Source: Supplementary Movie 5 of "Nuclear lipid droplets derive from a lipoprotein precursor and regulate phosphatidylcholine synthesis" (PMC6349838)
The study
The authors use cultured human hepatocarcinoma cells (Huh7) to ask where lipid droplets inside the nucleus come from and what they do. One factor tested is microsomal triglyceride transfer protein (MTP), which makes lipid droplets in the ER lumen, using MTP inhibitors (MTPi).

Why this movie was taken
To follow lipid droplets in living cells through mitosis, with and without MTP inhibition. Huh7 cells were preincubated with oleic acid for 24 h, then filmed in the same medium. Left panel (- MTPi): no inhibitor. Right panel (+ MTPi): with 100 nM BAY 13-9952. Red: lipid droplets (LipidTox Red). Green: chromatin (histone H2B-EGFP). Spinning disk confocal, one frame every 2 min; the printed clock runs from -120 to 448 min, with 0 min set when the cells of interest entered metaphase. White arrows were added by the authors, probably to mark the cells of interest and their daughters (not stated). Scale bar 10 µm.

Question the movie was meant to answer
How do the lipid droplets in the nuclear region compare before and after division, and does this differ between the two panels?

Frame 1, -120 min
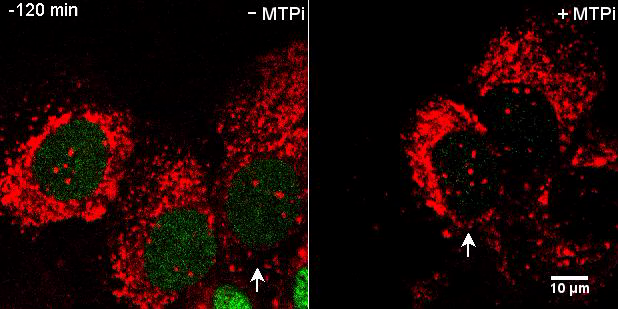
These hepatocyte-derived cells have turned the supplied oleic acid into triglyceride at the ER and stored it in lipid droplets, which LipidTox shows packed around every nucleus. Most droplets bud from the ER into the cytosol. In hepatocytes, MTP also loads triglyceride into the ER lumen, making lipoprotein precursors and luminal droplets. Because that lumen is continuous with the space inside the nuclear envelope, luminal droplets could be a source of nuclear ones. Mitosis tests this: the envelope opens, nuclear droplets can mix with the cytoplasm, and the daughters must rebuild nuclei that either exclude droplets, trap them or form new ones, with or without MTP activity.

Two hours before metaphase, both arrowed cells are still in interphase, with H2B-EGFP spread through rounded nuclei and no condensed chromosomes. The untreated nucleus holds a few droplets, and its neighbours also contain some. The inhibited cell has several within its nuclear outline, so MTPi has not left this region empty; these droplets may predate the inhibitor, as its time of addition is not given. H2B is much fainter there, making the nuclear edge less certain, and one optical section cannot separate droplets in the nucleoplasm from those in envelope infoldings.

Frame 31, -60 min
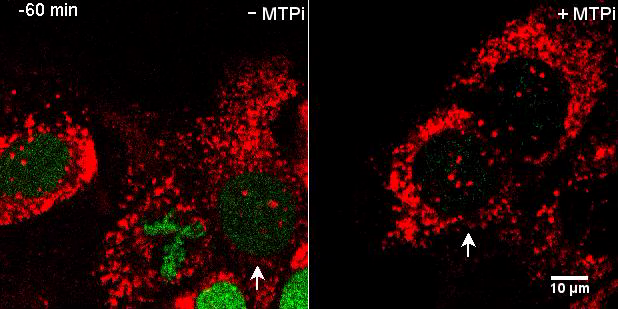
The unarrowed untreated neighbour has entered mitosis ahead of the marked cells. Its H2B chromatin was still smooth at -70 min, is ragged and condensing by -64 min, and by -60 min has compacted into bright chromosome arms with no rounded nuclear outline. Lipid droplets now lie between those arms, so the envelope has probably broken down and let nuclear and cytoplasmic droplets share one space. The three-armed arrangement is most simply prometaphase, with chromosomes still on their way to the metaphase plate; one optical section at this stage cannot exclude a multipolar spindle.

Both arrowed cells remain in interphase, and their nuclear-region droplets persist. In the untreated cell at the far edge, four droplets keep nearly the same spacing for most of the hour as the nucleus drifts, as expected if chromatin or envelope infoldings hold them in place. The inhibited cell also keeps several, so MTPi does not visibly clear existing droplets over this hour.

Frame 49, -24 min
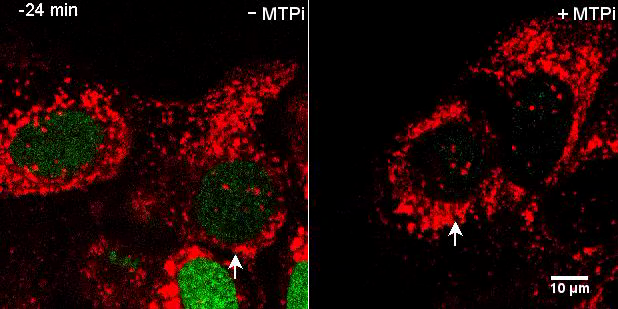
The dividing untreated neighbour aligns its chromosomes and then begins to separate them. Its three H2B arms resolve into one straight metaphase plate by -48 min, held until -30 min, as expected of a bipolar spindle. Droplets ring a clear zone beside the plate, probably because dense spindle microtubules exclude them, so droplets that were near the chromosomes are mostly kept at a distance before segregation, although one section could miss some. At -28 min the plate is suddenly lost from this section as the droplet ring elongates, and from -26 to -24 min a shorter chromatin strip lies about 7 µm nearer one pole. That displacement fits anaphase beginning between -30 and -26 min, with the sister chromosomes still out of focus.

Both arrowed cells remain in interphase or, at most, very early prophase. The untreated nucleus carries its two brightest droplets along at nearly constant spacing, and the inhibited cell keeps a central cluster. There, the droplet-poor area extends beyond the faint H2B signal, so lack of droplets alone does not mark the nuclear edge.

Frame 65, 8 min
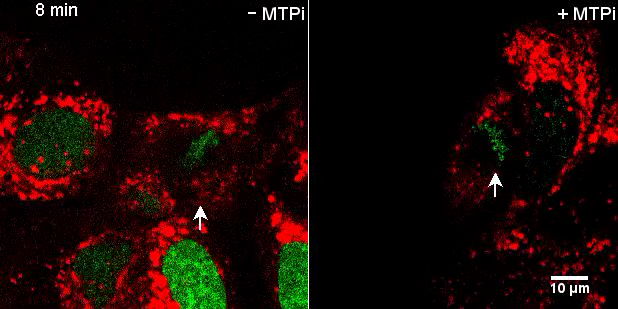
Both arrowed cells have opened their nuclei and aligned their chromosomes, ending any separation between nuclear and cytoplasmic droplets. In the untreated cell, H2B coarsens at -22 min, forms threads inside a still-rounded outline with droplets among them at -20 min, and is loose chromosome arms by -18 min, so the envelope probably opened around -20 to -18 min. The chromosomes then gather into a plate by -2 min, still unsegregated at 8 min. The inhibited cell's H2B also condenses by -20 min, passes almost out of focus until -14 min, and forms a plate by about 0 min.

Droplets retreat from the chromosomes in both cells, leaving clear flanks and few or none on either plate. Spindle exclusion fits, as in the earlier neighbour, and shows no obvious need for MTP activity. Cell rounding could also carry droplets out of this section, so the former nuclear droplets may be displaced rather than lost.

The earlier neighbour completes its division: its second chromatin mass enters focus at -22 to -20 min, and droplets ring both. The lower daughter's chromatin has since spread into a larger nucleus, with droplets mostly outside it.

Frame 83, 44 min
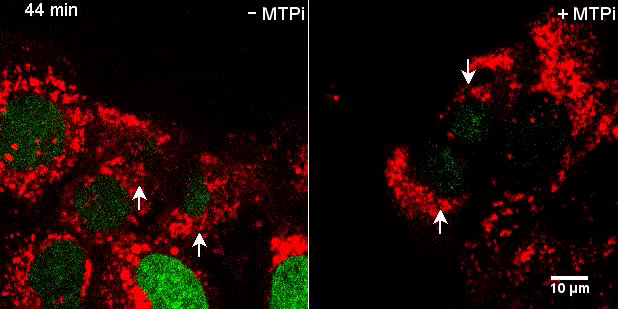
Both arrowed cells have segregated their chromosomes and are rebuilding nuclei that start nearly free of droplets. The untreated plate persists to 22 min, widens at 24 min and is two faint arcs by 26 min, so anaphase began at about 22 to 24 min. In the inhibited cell, the chromatin broadens at 16 min and is displaced toward one pole from 18 min, suggesting anaphase began between 14 and 18 min; its sister enters focus at 28 to 30 min. By 44 min the inhibited daughters' chromatin has loosened into rounded nuclei. One untreated daughter has an oval nucleus, while the other is too faint to judge.

Droplets crowd outside the new nuclei, notably on the side facing away from the sister in one inhibited daughter. In other cells, ER membranes seal around tightly packed chromatin, excluding bulky cytoplasmic contents; that probably happens here in both conditions. The undivided untreated neighbour keeps its droplet pattern throughout, so the near-emptiness probably follows mitosis. Any MTP effect should show later, if droplets reappear. The earlier neighbour's upper daughter already shows a few small, faint droplets over its growing nucleus.

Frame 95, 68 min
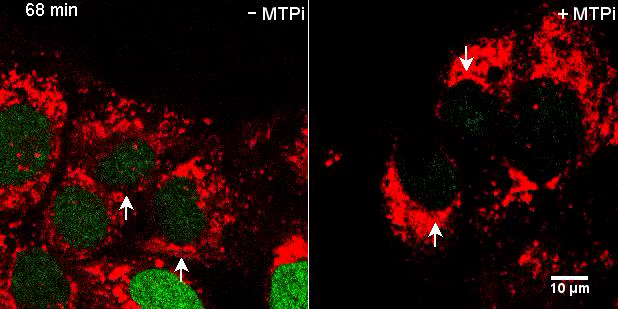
All four daughters are now expanding their nuclei, as expected once a sealed envelope resumes protein import and chromatin loosens. In the untreated pair, the nucleus too faint to judge at 44 min sharpens and roughly doubles in width by 64 min, and its sister grows from a narrow oval into a broad nucleus. Cell flattening after division probably adds to this by bringing more of each nucleus into the section. The inhibited nuclei enlarge too, while their H2B signal thins.

Growth has brought few droplets in. One untreated daughter shows a small droplet just inside its upper nuclear edge from about 56 min through 68 min; it could be nuclear, or cytoplasmic in an envelope fold. Its sister and both inhibited nuclei have no clear droplets, while dense caps remain against the inhibited nuclei, so closeness alone does not admit them. Undivided neighbours in both panels keep nuclear-region droplets. One edge droplet is too little to show an MTP effect.

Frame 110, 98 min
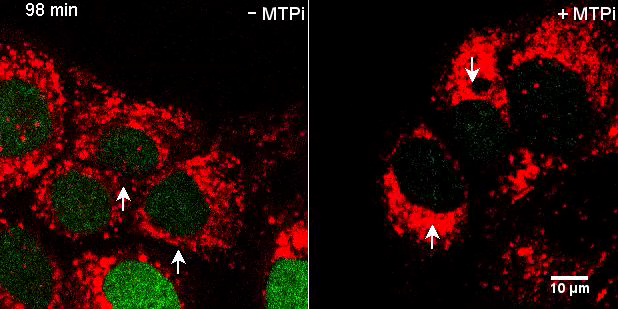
The daughters are settling into interphase: nuclear expansion is slowing, and the cytoplasm is redistributing its droplets around nuclei that remain almost free of them. Both untreated nuclei broaden only modestly. In the lower inhibited daughter, droplets that formed a one-sided cap at 68 min now extend as a thin rim to the side facing its sister, probably as microtubules and ER reorganise and the cell flattens. The rim stops at the nuclear edge, consistent with a sealed envelope.

The untreated daughter's single small droplet persists and by 98 min lies well inside the H2B outline, which makes a nuclear location more likely than I allowed at 68 min, though a deep envelope fold still fits. Its sister and both inhibited nuclei show no clear droplet. The undivided inhibited neighbour keeps about three droplets in similar relative positions, so MTPi still spares existing ones. One droplet in one of four daughters remains too little to reveal an MTP requirement.

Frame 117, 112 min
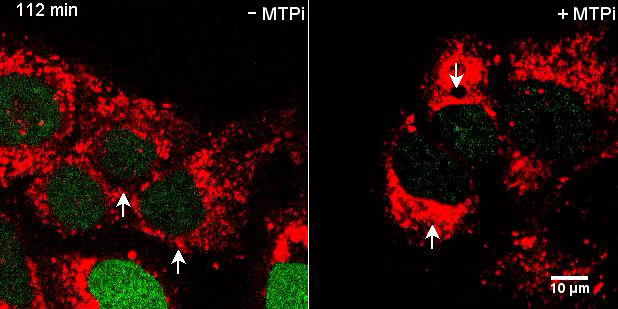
The daughters' nuclei remain sealed compartments with little lipid inside. The upper untreated daughter keeps its single small droplet within the H2B outline, now toward one side, while its sister and both inhibited nuclei still show none clearly. In the upper inhibited daughter, cytoplasmic droplets press into a tighter arc against the nucleus without entering it. The lower one keeps its dense cap, so the redistribution seen at 98 min has not gone much further. A round droplet-free space persists in the upper inhibited daughter's cytoplasm; it is probably a vacuole, although faint H2B cannot rule out a micronucleus.

The undivided inhibited neighbour changes most. Between 104 and 112 min its nucleus shifts by roughly 7 to 8 µm and its droplets shift with it: two near the upper edge keep their spacing, and the earlier pair moves about equally far until one is lost, probably from focus. Droplets held in the nucleus or in envelope folds would do this despite MTPi, but so would a shift of the whole cell. Its H2B signal also strengthens by 112 min, so the cell may be rounding and condensing its chromatin as it prepares for mitosis.

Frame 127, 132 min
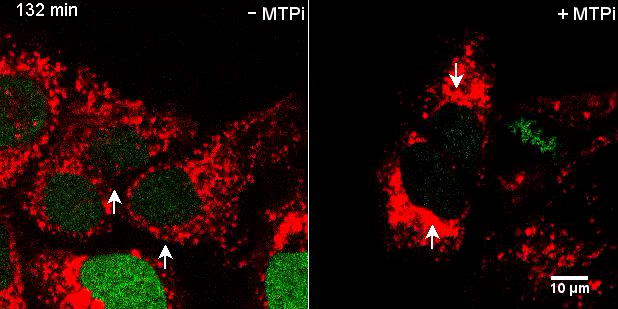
The unarrowed inhibited neighbour has now entered mitosis, giving MTPi a second test. Its H2B, still within a rounded nucleus at 112 min, is clumped at 114 min, spreads as scattered threads by 116 min, gathers into an arc by 118 min and straightens into a plate by 126 min, unsegregated at 132 min. Envelope breakdown is therefore likely near 114 to 116 min, with spindle capture then congressing the chromosomes. The two droplets near its upper nuclear edge are no longer identifiable from 114 min, and the plate's surroundings stay largely droplet-free, as in the earlier divisions. Its 104 to 112 min shift was therefore probably premitotic rounding.

Among the arrowed daughters, the upper untreated nucleus still carries its one small droplet, which holds its place toward the same side through 132 min even as the H2B signal dims, probably from focus. Its sister has none clearly. The inhibited caps persist outside both nuclei, while the droplet-free space flattens and vanishes by 126 min, favouring a vacuole over a micronucleus.

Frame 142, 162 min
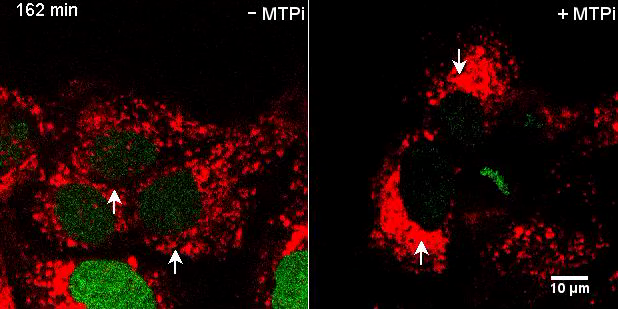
The unarrowed inhibited neighbour has satisfied its spindle checkpoint and separated its chromosomes, so MTPi does not block anaphase here. Its metaphase plate persists through 156 min and loosens at 158 min. By 162 min it is replaced by a compact H2B bar and a fainter patch about 18 µm away, probably its sister lying partly out of focus. That distance within six minutes fits anaphase, with kinetochore fibres shortening while the spindle elongates. The space between the masses is nearly droplet-free, so the new nuclei should again start with little lipid, though this is one section.

The arrowed daughters' nuclei still largely exclude droplets. Both inhibited nuclei stay clear despite dense caps, and the lower cap now continues as a thin rim towards its sister, along the envelope rather than into it. The upper untreated nucleus keeps the one small droplet it has carried since about 56 min, still toward the same side of the nucleus at 162 min, with fainter spots beside it in some frames. A droplet that stays in one nucleus for over 100 min is probably held there or in an envelope fold, but one droplet does not yet make an MTP effect.

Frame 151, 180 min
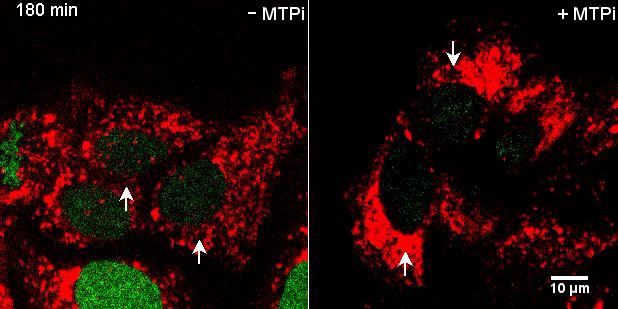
The unarrowed inhibited neighbour is now leaving mitosis and rebuilding nuclei, so MTPi does not block this step. Its fainter upper chromatin mass, still compact at 168 min, loosens from about 170 min into a rounded nucleus by 180 min, confirming it as the sister of the H2B bar. The bar itself fades after 170 min to a barely visible patch, through decondensation, loss of focus or both. Droplets gather beside the upper new nucleus but not clearly within it, repeating the near-empty start of the arrowed daughters.

At the edge of the untreated panel, the undivided neighbour whose nucleus held several droplets has almost certainly entered mitosis: its H2B turns patchy as it drifts out at 162 min, bright chromosomes return in its place at 170 min, and they form a plate-like bar from 176 min. This gives the untreated condition a third division.

Both inhibited nuclei remain clear despite their caps. The upper untreated nucleus now carries two to several small spots from about 168 min, and the earlier untreated neighbour's upper daughter shows one droplet inside its outline from about 166 min. This may be the start of recovery without inhibitor, though the spots are small.

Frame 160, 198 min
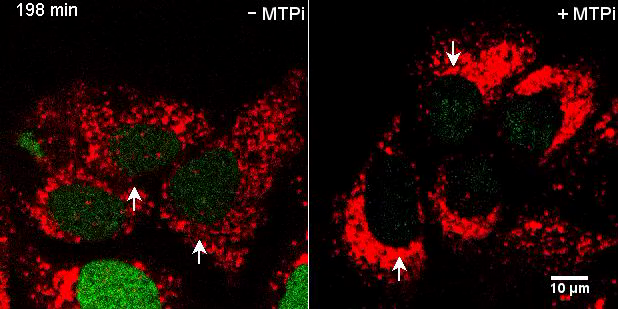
The unarrowed inhibited neighbour's two daughters are both rebuilding expanding nuclei, so MTPi does not prevent this step. The upper nucleus widens from about 10 to 14 µm, while its sister, barely visible at 180 min, returns from 186 to 188 min as diffuse H2B and is rounded by 192 min. Its earlier fading was therefore decondensation, probably with loss of focus. Droplets collect in crescents on the sides facing away from the sister, as in the arrowed inhibited daughters, probably because cytoplasm and ER were displaced poleward during division. One small droplet lies near the lower nucleus, just outside its brighter H2B, where the faint edge makes inside and outside hard to tell apart.

The untreated edge cell keeps its metaphase plate through 192 min. By 194 to 198 min only a shorter, compact mass remains, shifting away from the plate's position and into view. Anaphase is likely, with the sister beyond the field.

Several small spots persist over the upper arrowed untreated nucleus, and one droplet stays within the earlier untreated neighbour's daughter, whereas the arrowed inhibited nuclei stay nearly clear. This may be early recovery requiring MTP, but the droplets are still few.

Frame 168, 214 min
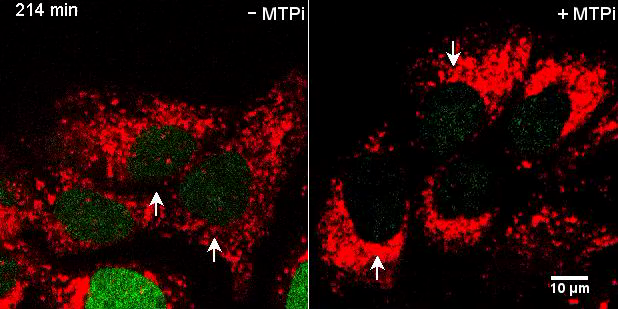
The interphase nuclei stay sealed against the cytoplasmic droplets, while the droplets outside continue to rearrange. In the lower arrowed inhibited daughter, the thin rim on the sister-facing side breaks up and shortens into a thicker horn of the basal cap, and the nucleus broadens modestly. The cap follows the nuclear outline without entering it, so droplets pressing against the envelope still do not gain access. Its arrowed sister is equally clear.

The upper arrowed untreated nucleus carries a few spots, including a brighter droplet inside the H2B outline from about 208 to 214 min, while its sister shows only dim ones. Their persistence makes early recovery somewhat more likely, but a fold or overlying cytoplasm could still explain them.

The newer inhibited daughters keep their crescents. The small droplet beside the lower nucleus moves outward and reaches the crescent by about 212 min, so it was probably cytoplasmic.

The untreated edge cell's compact chromatin shifts a few micrometres further inward by 202 min, then fades from 204 min to a faint patch in the same droplet-rich cell. Decondensation after anaphase is the likeliest reason, though loss of focus may add to it.

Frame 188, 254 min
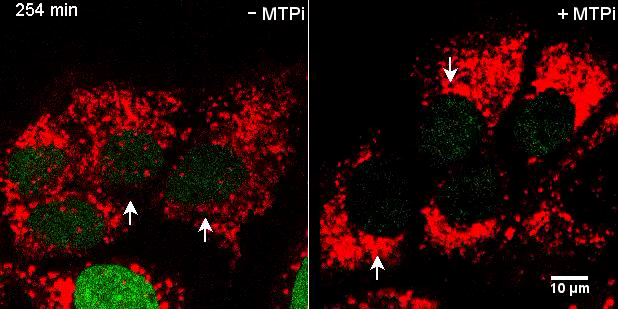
The arrowed untreated daughters now show the strongest sign yet of nuclear droplet recovery. The bright droplet inside the upper nucleus stays put from 214 min, and from about 230 to 240 min several smaller ones join it inside the H2B outline. Its sister carries a small droplet just inside its margin from about 232 min, with a few dimmer ones. The two cells' cytoplasm separates after 228 min, while their nuclei move apart by only about 3 µm. Both arrowed inhibited nuclei remain clear beside their dense caps, as do the newer inhibited pair.

This contrast favours MTP-dependent formation, perhaps from luminal droplets reaching the nucleus through the inner envelope. However, untreated cytoplasm also has more dispersed droplets that could overlie or indent nuclei.

The untreated edge cell's faint chromatin patch expands between 220 and 240 min into a rounded nucleus beside the upper arrowed daughter, then broadens. It lies where the compact anaphase mass faded, so it is most likely that cell's daughter rebuilding its nucleus. Many droplets still overlap it at first, probably from cytoplasm lying over a nucleus not yet fully in the section.

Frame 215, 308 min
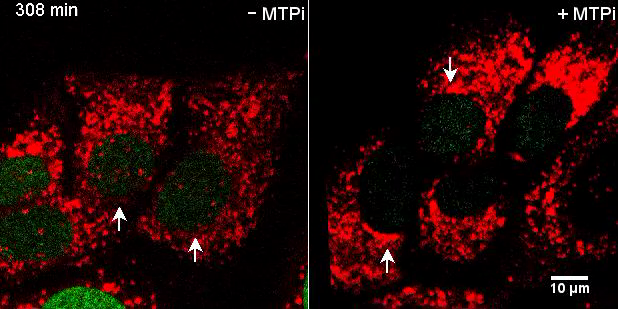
The untreated nuclei now hold droplets that travel with them, strengthening the case for real recovery. In the upper arrowed daughter, a central droplet, the bright one near the lower edge and one near the upper edge keep roughly the same arrangement from 272 to 308 min while the nucleus drifts about 2 µm. In the earlier neighbour's daughter below it, one droplet stays well inside the H2B outline as that nucleus moves roughly 7 µm over the interval. Loose overlying cytoplasm would probably shuffle more, so these droplets are likely held by chromatin or in envelope folds. The other arrowed daughter keeps one distinct droplet inside its margin from about 286 min, and a second by 298 min. The edge cell's new nucleus also shows one or more from about 262 min.

The inhibited daughters spread their cytoplasmic droplets: the lower arrowed cap and the newer lower crescent loosen into broader, granular fields. Their nuclei nevertheless remain clear, except for one small droplet inside the upper arrowed nucleus from about 300 min. Dispersal alone therefore seems not to fill nuclei, which favours an MTP-dependent luminal source. Yet these droplets still lie mostly to one side, so overlap remains a partial alternative, and few cells are compared.

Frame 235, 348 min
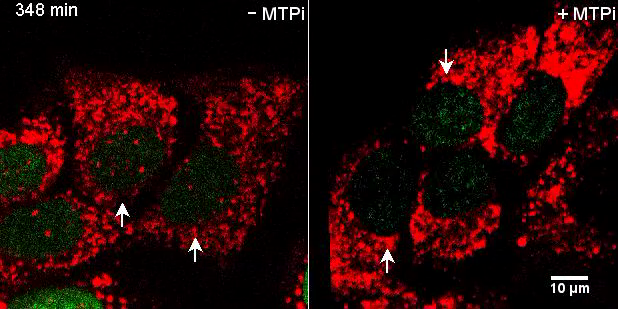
Droplets remain in the untreated nuclei, while MTP-inhibited nuclei stay sparse but not completely empty. The upper arrowed untreated daughter keeps several small droplets inside its H2B outline, including the bright one toward its lower edge that has been there since before 220 min. The earlier neighbour's daughter below keeps its central droplet, and a second near its upper edge, at the nuclear margin until about 310 min, lies clearly inside by 328 to 348 min; it could have moved inward, or the nucleus could have turned. The other arrowed daughter keeps one distinct droplet, now nearer the centre, and a second on the opposite side.

Among the inhibited cells, the upper arrowed nucleus keeps a single small droplet inside its right side through almost every frame from 312 to 342 min, dimming only at 344 to 348 min. Such persistence suggests one real droplet in the nucleus or in an envelope fold, drifting slightly through the focal plane. Inhibition therefore probably reduces nuclear droplets rather than abolishing them, leaving some MTP activity or another source. Dense cytoplasmic droplets still stop at the nuclear edges, even where a tongue pushes between two nuclei by 342 min.

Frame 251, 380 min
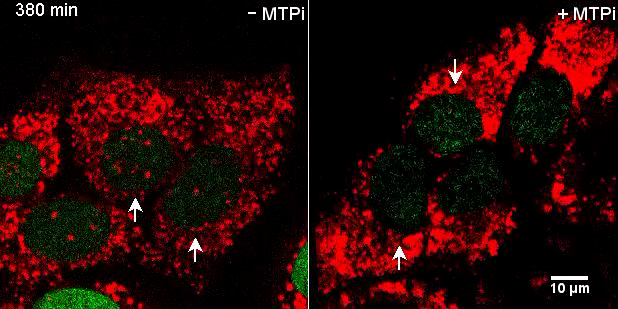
The untreated nuclei are holding on to their recovered droplets. In the earlier neighbour's daughter, two droplets keep a similar spacing (about 6 to 7.5 µm) and orientation while the nucleus moves about 5 to 6 µm from 348 to 380 min. This is the clearest sign yet that droplets are held by chromatin or envelope folds rather than lying in loose cytoplasm. The upper arrowed nucleus carries roughly half a dozen small droplets, and its sister keeps one distinct central droplet throughout. The edge cell's daughter also holds several, so nuclei from three untreated divisions have now refilled.

With MTPi, the upper arrowed nucleus keeps the same single droplet from 350 to 370 min, loses it briefly, and shows it again at 376 to 378 min, by then shifted toward the upper side. Its brief losses fit movement through the focal plane better than repeated synthesis and breakdown. The lower arrowed nucleus shows one or two tiny, faint spots from about 378 min, and the newer pair stays clear. Abundant cytoplasmic droplets lie against these nuclei, so droplet supply does not seem limiting; lost MTP-dependent luminal lipid probably is, though these are few cells in single sections.

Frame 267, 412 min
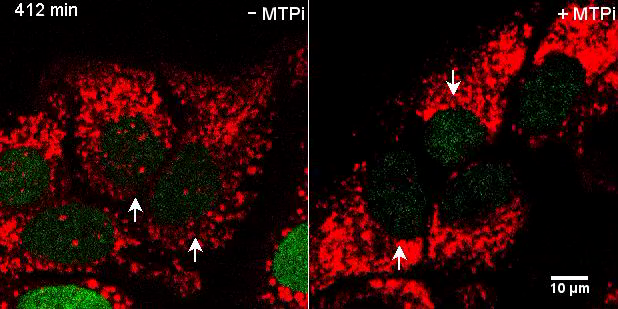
The untreated nuclei keep the droplets they have regained, and the MTP-inhibited nuclei stay nearly empty, so the difference looks sustained rather than momentary. In the earlier untreated neighbour's daughter, two droplets remain about 7.5 µm apart through 412 min and rotate only slightly, again as expected if chromatin or envelope folds hold them. The upper arrowed nucleus keeps several small droplets, including the bright one near its lower edge, while its sister retains its central droplet and shows a second beside it from about 400 min. That one may be new or newly in focus.

With MTPi, the single droplet of the upper arrowed nucleus moves steadily from the interior to the upper rim between 382 and 402 min and is lost against the cytoplasmic cap by 404 min. The nucleus may have turned and carried it to the edge, or it may have lain in a fold opening to the cytoplasm. The lower arrowed nucleus shows two small droplets in many frames from about 390 min. Small droplets also spread along the newer upper daughter's lower margin but stop there. Contact therefore rarely if ever leads to entry, consistent with, though not proof of, an MTP-dependent luminal source.

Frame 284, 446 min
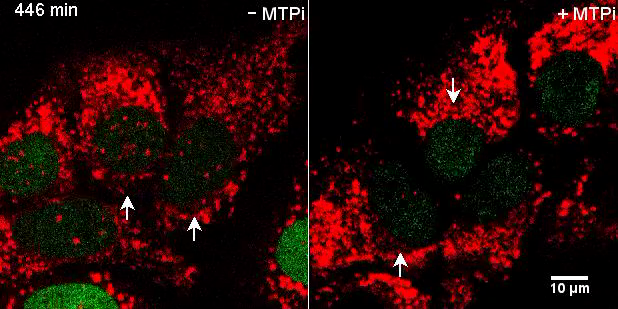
The untreated nuclei are still gaining or retaining droplets more than seven hours after metaphase, while the MTP-inhibited nuclei remain nearly empty. The upper arrowed untreated nucleus now shows about eight small droplets inside its H2B outline, and its sister shows several rather than one or two, some probably brought into focus. Below them, the pair in the earlier neighbour's daughter stays about 7 to 8 µm apart, as expected of tethered droplets.

With MTPi, droplets gather into a rim under the newer upper daughter's nucleus from 418 min, yet its interior stays clear. The lower arrowed nucleus keeps its two small droplets, a few micrometres apart, in most frames from 412 to 446 min, so exclusion is not absolute; in U2OS cells, nuclear droplets form in place at the inner nuclear membrane, a different route from the MTP-dependent one in hepatocytes (PMC8846306).

Before mitosis the inhibited cell held several droplets, so division probably cleared old ones and MTPi limited replacement. That fits an MTP-dependent luminal source, though few cells, single sections and unequal cytoplasmic droplet dispersal limit the conclusion.

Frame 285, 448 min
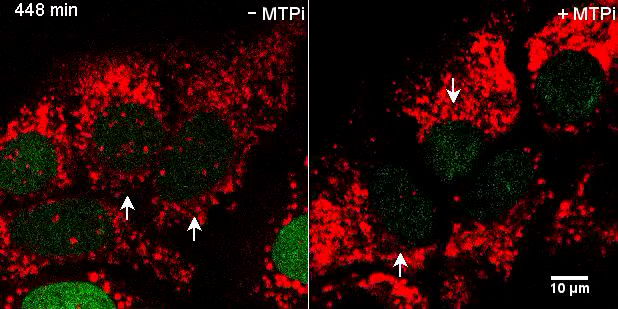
The system does not visibly change over these last two minutes. About half a dozen droplets in the upper arrowed untreated nucleus and about four in its sister keep their arrangement while both nuclei shift roughly 1 µm. Much of the surrounding cytoplasm shifts the same way, so this short step alone says little about tethering; the longer movements seen earlier are better evidence. The pair in the unarrowed neighbour's daughter also persists.

With MTPi, the lower arrowed nucleus keeps its two small droplets, and the others stay essentially clear beside abundant cytoplasmic droplets.

Overall, nuclei in both conditions held droplets before mitosis and restarted nearly empty, but only untreated daughters clearly refilled, in the arrowed pair and in daughters of two neighbouring divisions. That favours new MTP-dependent formation over trapping at division, probably from lipid in the ER lumen. This movie does not show that route, and it compares few cells in single sections.

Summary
Huh7 cells store supplied oleic acid as triglyceride in lipid droplets, most of which bud into the cytosol, while MTP also loads lipid into the ER lumen, which is continuous with the nuclear envelope space. At -120 min, both arrowed cells were in interphase with several droplets in the nuclear region. Both condensed their chromosomes by about -20 min, the untreated envelope probably opened by -18 min, and both had metaphase plates with largely droplet-free flanks near 0 min. The inhibited cell began anaphase between 14 and 18 min, the untreated one at 22 to 24 min. By 44 to 68 min, expanding daughter nuclei excluded nearly all droplets, which collected outside them. The upper untreated daughter held one small droplet from about 56 min, two to several by 168 to 180 min and about eight by 446 min; its sister held a distinct droplet from about 286 min and several by the end. Daughters of two other untreated divisions also refilled. Inhibited nuclei stayed nearly empty despite abundant droplets beside them.

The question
The movie answers this partly. Nuclear-region droplets were present before division in both arrowed cells (-120 min) and nearly absent afterwards (68 min). They then returned clearly in untreated daughters (254, 308 and 448 min), but hardly at all with MTPi: one droplet in the upper arrowed nucleus at about 300 to 402 min, two small ones in the lower from about 380 to 448 min, and none clearly in the daughters of a second inhibited division. This favours MTP-dependent formation in new nuclei over trapping at division. The same contrast appears in other dividing cells in the paper's Supplementary Movie 6, where untreated daughters regain bright nuclear spots and inhibited ones do not. The route from the ER lumen is not shown. Here there are three untreated and two inhibited divisions, single sections cannot exclude envelope folds, inhibited H2B is faint, and cytoplasmic droplets were dispersed unequally.

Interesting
First, droplets cleared the flanks of metaphase plates and then gathered on the sides of inhibited daughters facing away from the sister (68 and 198 min). The spindle and ER may sort droplets, helping new nuclei start empty. I am fairly sure of the pattern, not the cause; label tubulin and ER, and depolymerise microtubules.

Second, two droplets in an untreated neighbour's daughter kept a similar spacing and orientation while their nucleus moved 5 to 6 µm (348 to 380 min). Chromatin or envelope folds may tether them. The shared motion is fairly certain, the anchor unknown; image lamin and an inner-membrane marker in three dimensions, with electron microscopy.

Third, the untreated sisters refilled unequally, the upper nucleus earlier and more fully (56 to 348 min). Inherited ER, lipid or MTP may differ, but focus could mimic this, so confidence is low. Volumetric imaging of many sister pairs, with MTP tagged, would test it.

